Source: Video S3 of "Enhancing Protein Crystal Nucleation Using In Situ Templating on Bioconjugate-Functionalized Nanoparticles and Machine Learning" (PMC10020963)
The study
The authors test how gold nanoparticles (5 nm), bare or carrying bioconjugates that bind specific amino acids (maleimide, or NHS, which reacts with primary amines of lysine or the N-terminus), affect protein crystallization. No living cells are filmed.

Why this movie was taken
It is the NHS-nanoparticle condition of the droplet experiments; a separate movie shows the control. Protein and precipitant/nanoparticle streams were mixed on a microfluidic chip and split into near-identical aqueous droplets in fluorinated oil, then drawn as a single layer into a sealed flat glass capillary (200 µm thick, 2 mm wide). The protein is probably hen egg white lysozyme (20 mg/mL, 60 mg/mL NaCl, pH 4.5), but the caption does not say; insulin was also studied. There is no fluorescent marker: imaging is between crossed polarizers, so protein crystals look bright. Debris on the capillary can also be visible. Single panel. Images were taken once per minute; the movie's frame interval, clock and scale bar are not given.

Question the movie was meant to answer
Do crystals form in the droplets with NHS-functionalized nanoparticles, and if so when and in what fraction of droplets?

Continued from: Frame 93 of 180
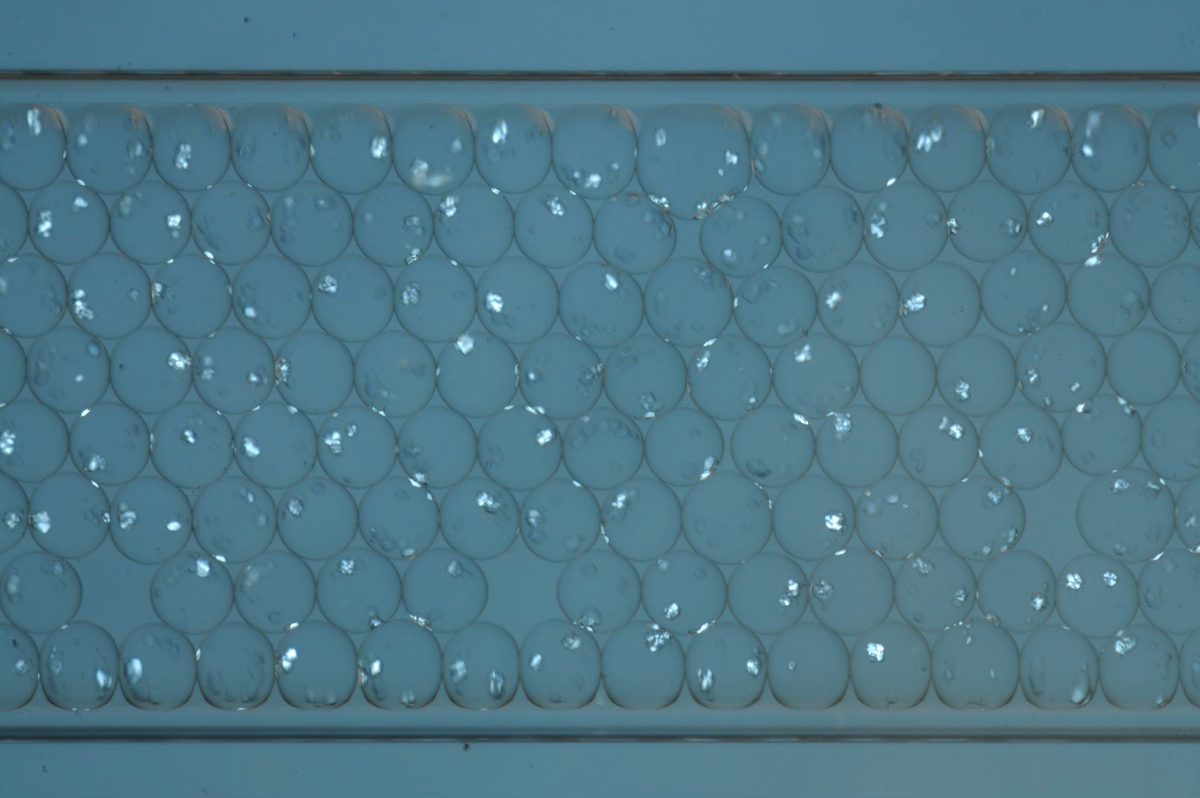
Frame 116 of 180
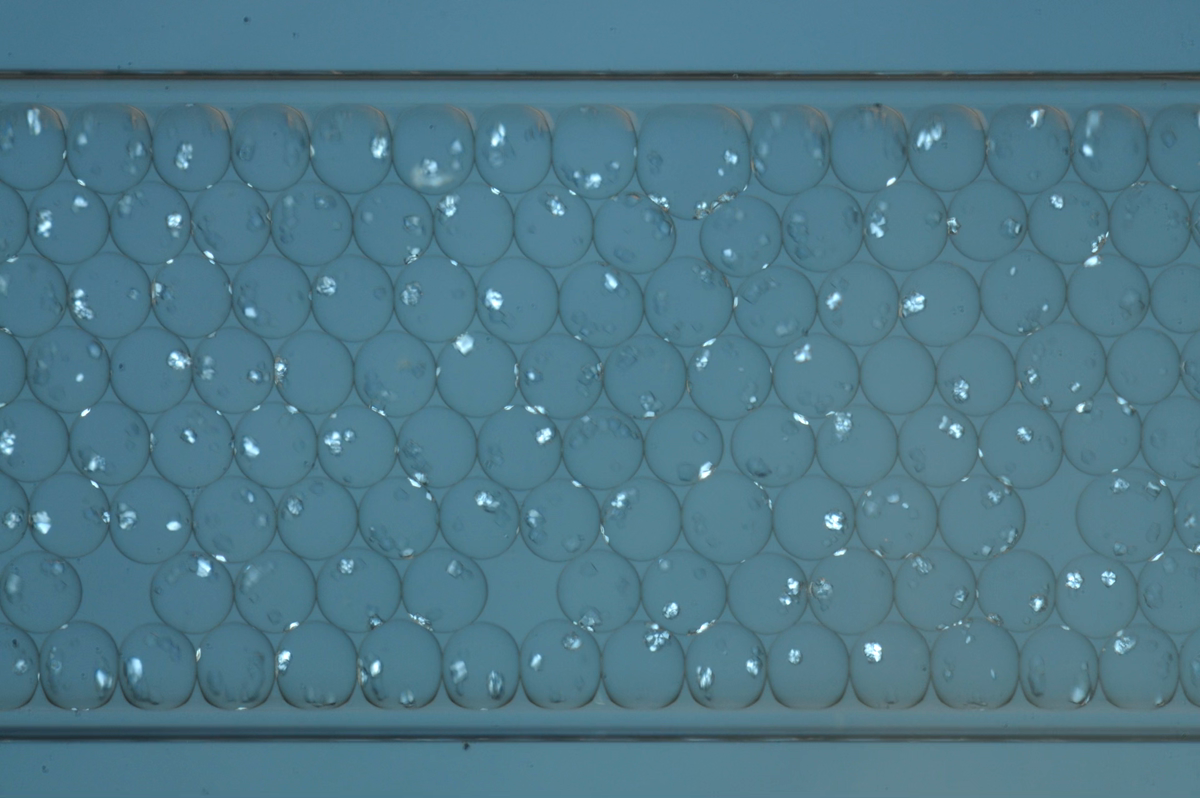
In droplets that crystallized early, most of the available protein has probably already left solution, because established crystals barely change here. Their clusters keep nearly the same size and lobed outlines, as expected near solubility, where molecules join and leave a crystal at nearly equal rates. The dissolved protein itself is not visible, so very slow growth is also possible.

The late droplets behave differently. The far-wall body that appeared before frame 93 more than triples in bright area, which supports a late nucleus feeding on protein no earlier crystal had used. In the fourth row near the trailing edge, a droplet that had stayed clear shows its first faint bodies by about frame 112. A faint outlined body in a fifth-row droplet near the trailing vacancy has also become clearer.

Some crystals are still loose. A second-row crystal shifts within its stationary droplet, and in the oversized droplet a bright crystal moves and goes dark between frames 112 and 116 while its outline remains, so it turned to extinction without dissolving. The raft is still, without fusion. One fourth-row droplet remains without a visible crystal, so even in identical solution nucleation is not guaranteed on this timescale.

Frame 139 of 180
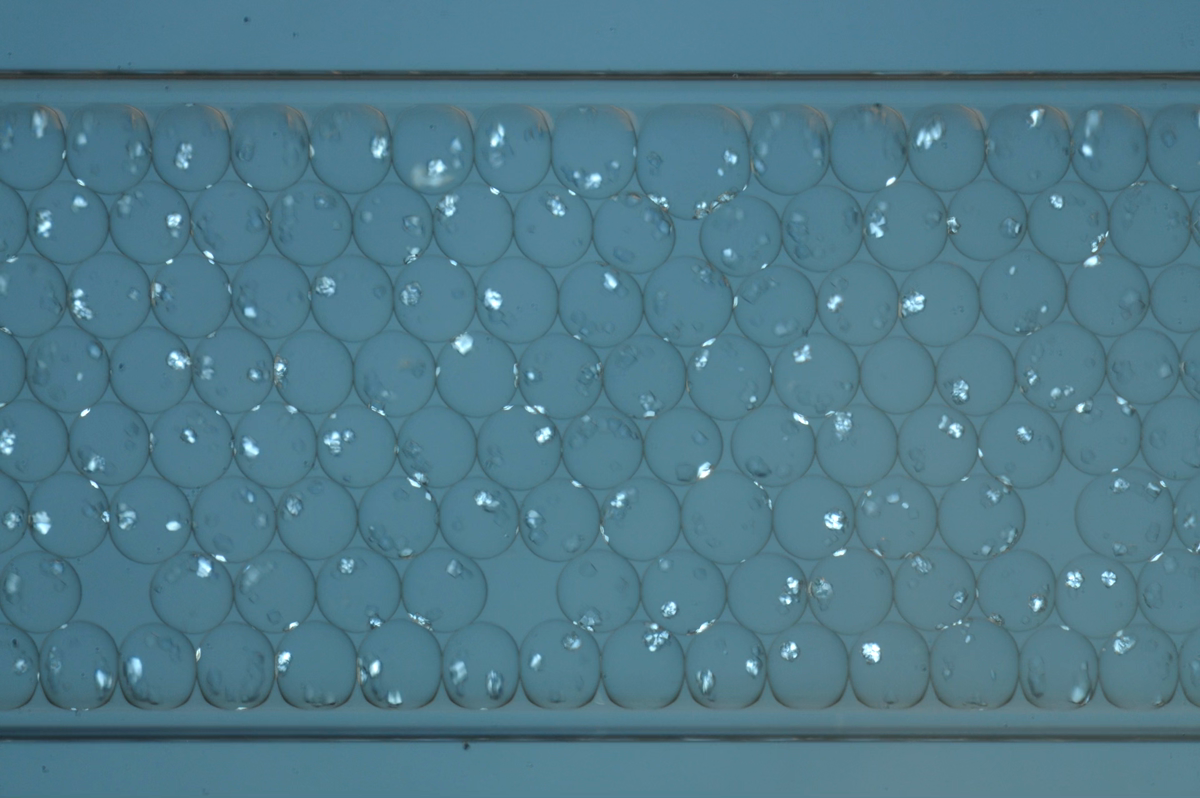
Two populations are now clear. Crystals that formed early keep their sizes, lobed outlines and mostly their places; their droplets are probably close to solubility, with little excess protein left to drive growth. Small crystals persist beside larger ones in the same droplet, so there is no visible ripening in which protein leaves the small ones to feed the large.

Crystals that formed late are still growing. In the fourth row near the trailing edge, the faint bodies that first showed around frame 112 have become several sizeable crystals, one bright and angular, which makes late nucleation in that droplet the best reading. The late far-wall crystal also gains nearly half again in area as it shifts toward the droplet's inner side. Both had their own undepleted protein to draw on.

One clear fourth-row droplet still shows no certain crystal beside crystal-bearing neighbours, though a speck is barely detectable in it from about frame 138. Intact droplets and separating oil probably keep it unseeded, so it must nucleate by itself. Widespread conversion alone cannot show that NHS-gold helped; that needs the control.

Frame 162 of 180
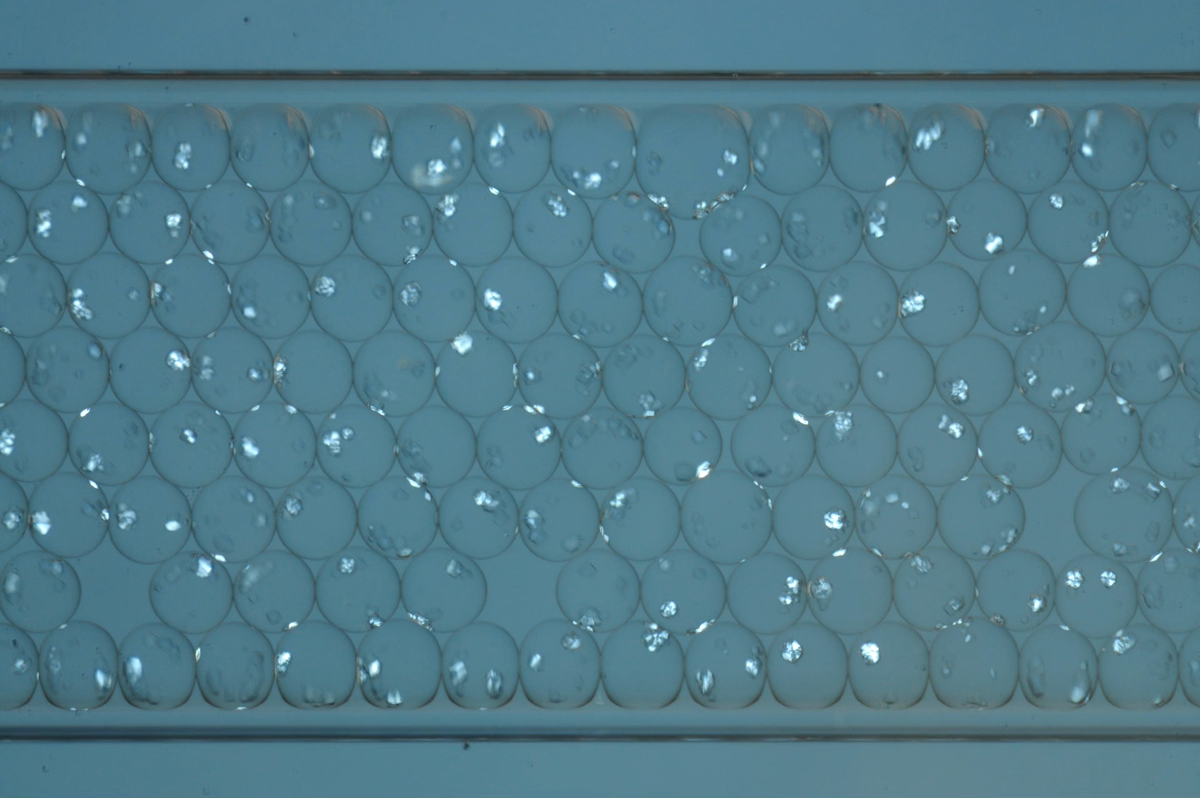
The fourth-row droplet that stayed clear longest now contains a crystal. A speck barely detectable around frames 138 to 142 grows in place, is bright by about frame 151 and is distinct by frame 162. Because no earlier crystal was visibly consuming its protein, this trial could remain supersaturated and nucleate by chance long after its neighbours. An existing particle turning or drifting into view is unlikely, given the gradual, steady rise.

The other late droplets keep growing too. Near the trailing edge of the same row, the late crystal becomes larger and clearly straight-edged, and the far-wall one enlarges by about a third. These late crystals grew in droplets with few competitors, which may be why facets show better than in the lobed early clusters.

Elsewhere, established crystals barely change in size, consistent with depleted protein around them. Some are still mobile: a second-row crystal shifts within its droplet and brightens by frame 142, while a bright cluster beside the newly occupied droplet moves to its own droplet's edge and dims between frames 156 and 158. Both droplets stay in place, so crystal movement and reorientation explain these jumps better than growth or dissolution.

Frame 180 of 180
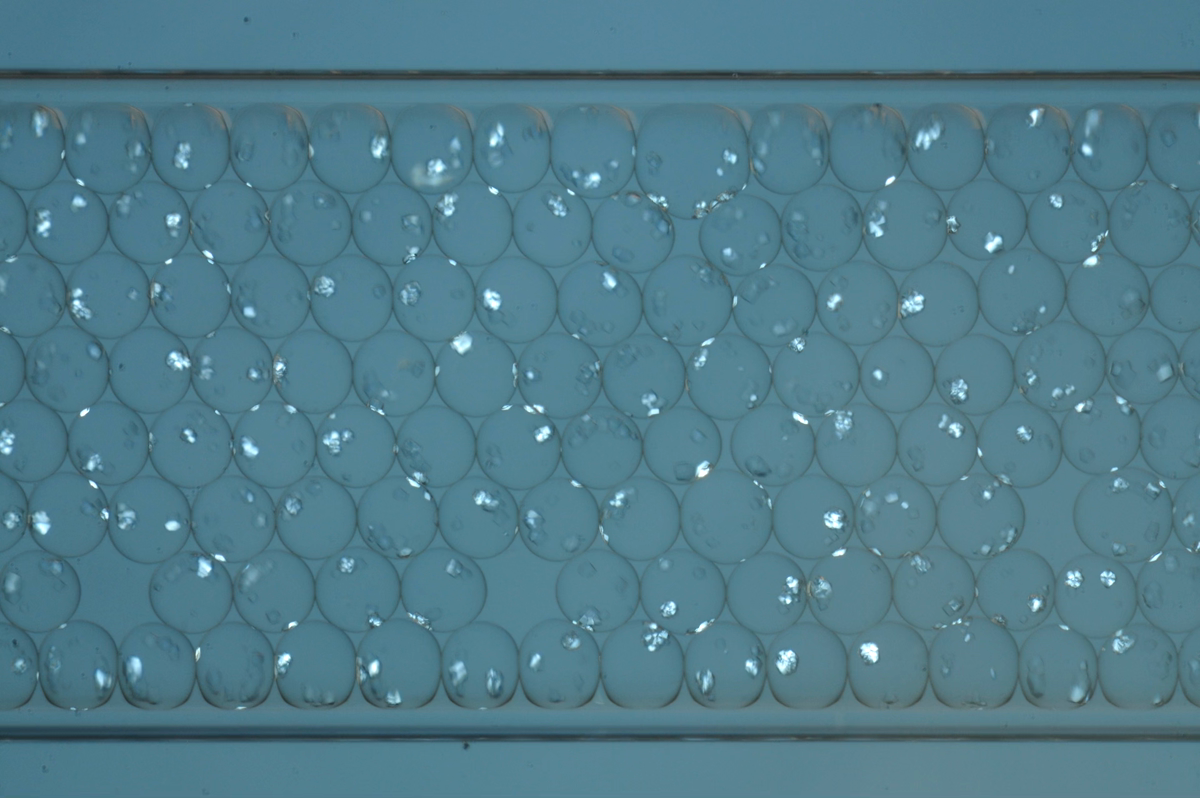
The last droplets to crystallize are still drawing protein out of solution. The fourth-row speck gets steadily larger and brighter through frame 180 while staying in nearly the same place, which strengthens the reading of a late crystal over a particle drifting into view. The late crystals near the trailing edge and in the far-wall droplet enlarge as well. With no older crystal visible in these droplets, each nucleus probably still has excess protein around it.

Established crystals in neighbouring droplets keep their sizes, so their growth has probably nearly stopped. The far-wall cluster also shifts and turns within its stationary droplet between frames 168 and 171, so its jump in brightness there is partly reorientation. A fourth-row body in the middle of the raft brightens in place, which fits a change of orientation better than growth.

By the end, every droplet lying fully in view appears to hold at least one crystal, often several, though dim bodies keep the exact fraction uncertain. Most became visible early, with a long tail of late ones. Whether NHS-gold hastened this needs the control.

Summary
Each droplet is a sealed trial in which dissolved protein, probably lysozyme, is supersaturated by salt. Molecules cluster and separate until a cluster passes the critical size; it then grows, probably depleting the protein around it. NHS-gold could bind protein amines and lower that barrier, but neither particles nor binding are visible.

At frame 1 almost every droplet is clear, yet a few hold faint bodies that ride with their droplets and later become crystals. Counting dim bodies as well as bright ones, roughly a sixth of the droplets are occupied by frame 8, a third or more by frame 12, half by about frames 16 to 18, three quarters by frame 30, nine tenths by frame 47 and about 95 percent by frame 70. Crystal area rises fastest between about frames 24 and 58, then slows, as expected if each droplet uses up its excess protein. Three droplets stay clear much longer and gain crystals around frames 78 to 86, 112 and 138; those crystals are still growing at the end while the early ones have stopped. Sudden brightness changes mostly fit crystals turning between the polarizers. The raft slides and comes to rest by about frame 60, without visible fusion. At one image per frame, frame numbers would be minutes, but this is unconfirmed.

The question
Yes, crystals very probably form, in every droplet lying fully in view by frame 180. Frames 1 and 8 show the lag, frame 19 the early growth, frame 70 widespread crystals, and frame 180 near-complete conversion. In the paper's control movie the same process comes far later: few droplets hold a body before about frame 150, half do only near frame 215, and at frame 180, when the NHS droplets are essentially all converted, about a fifth do. If both movies have the same frame interval and start equally soon after mixing, visible crystallization is about ten times faster in the NHS-gold condition. The control shows no sign of a lower final yield that would explain this: nearly all its droplets also convert by frame 355. The NHS droplets end with more numerous and smaller bright bodies (about 330 against 190 in a similar field, at roughly half the median area), which points to faster nucleation rather than only faster growth. Still unsettled are the absolute times, the effect of bare gold without NHS, and repeatability, with one movie per condition. Dim or extinguished crystals can be missed, and droplets left and entered the view early on.

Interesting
1. Late nucleation. A few droplets stayed clear long after their neighbours crystallized. This could be chance nucleation, or unequal numbers of active sites, such as gold aggregates. The delay is clear; its cause is not. Fit the clear fraction over time with one rate or a mixture, varying particle dose and droplet volume.

2. Bright points at droplet contacts. These are absent in the early frames, multiply from about frame 30 and persist, and similar ones appear late in the control, so they are probably crystals and not edge refraction, and need no NHS-gold. Protein might crystallize at the surfactant-coated interface, or crystals might lodge there. Rotate the polarizers, image at higher magnification, change surfactant and include protein-free droplets.

3. Lobed clusters and faceted crystals. Most early bodies here become lobed clusters, while one of the late ones and many control crystals are straight-edged. Fast nucleation at many sites on or near gold, intergrowth, or new nuclei seeded by existing crystals could explain the clusters; their origin is a guess. Small bodies persist beside large ones, with no visible ripening. Other particles act as nucleants for lysozyme: polystyrene nanospheres raised the number of screening conditions giving crystals, without a consistent effect on crystal number or size (PMC2615210). High-resolution time-lapse and X-ray diffraction would separate single crystals from polycrystals, and bare-gold and NHS-quenched particles would show whether the chemistry matters.

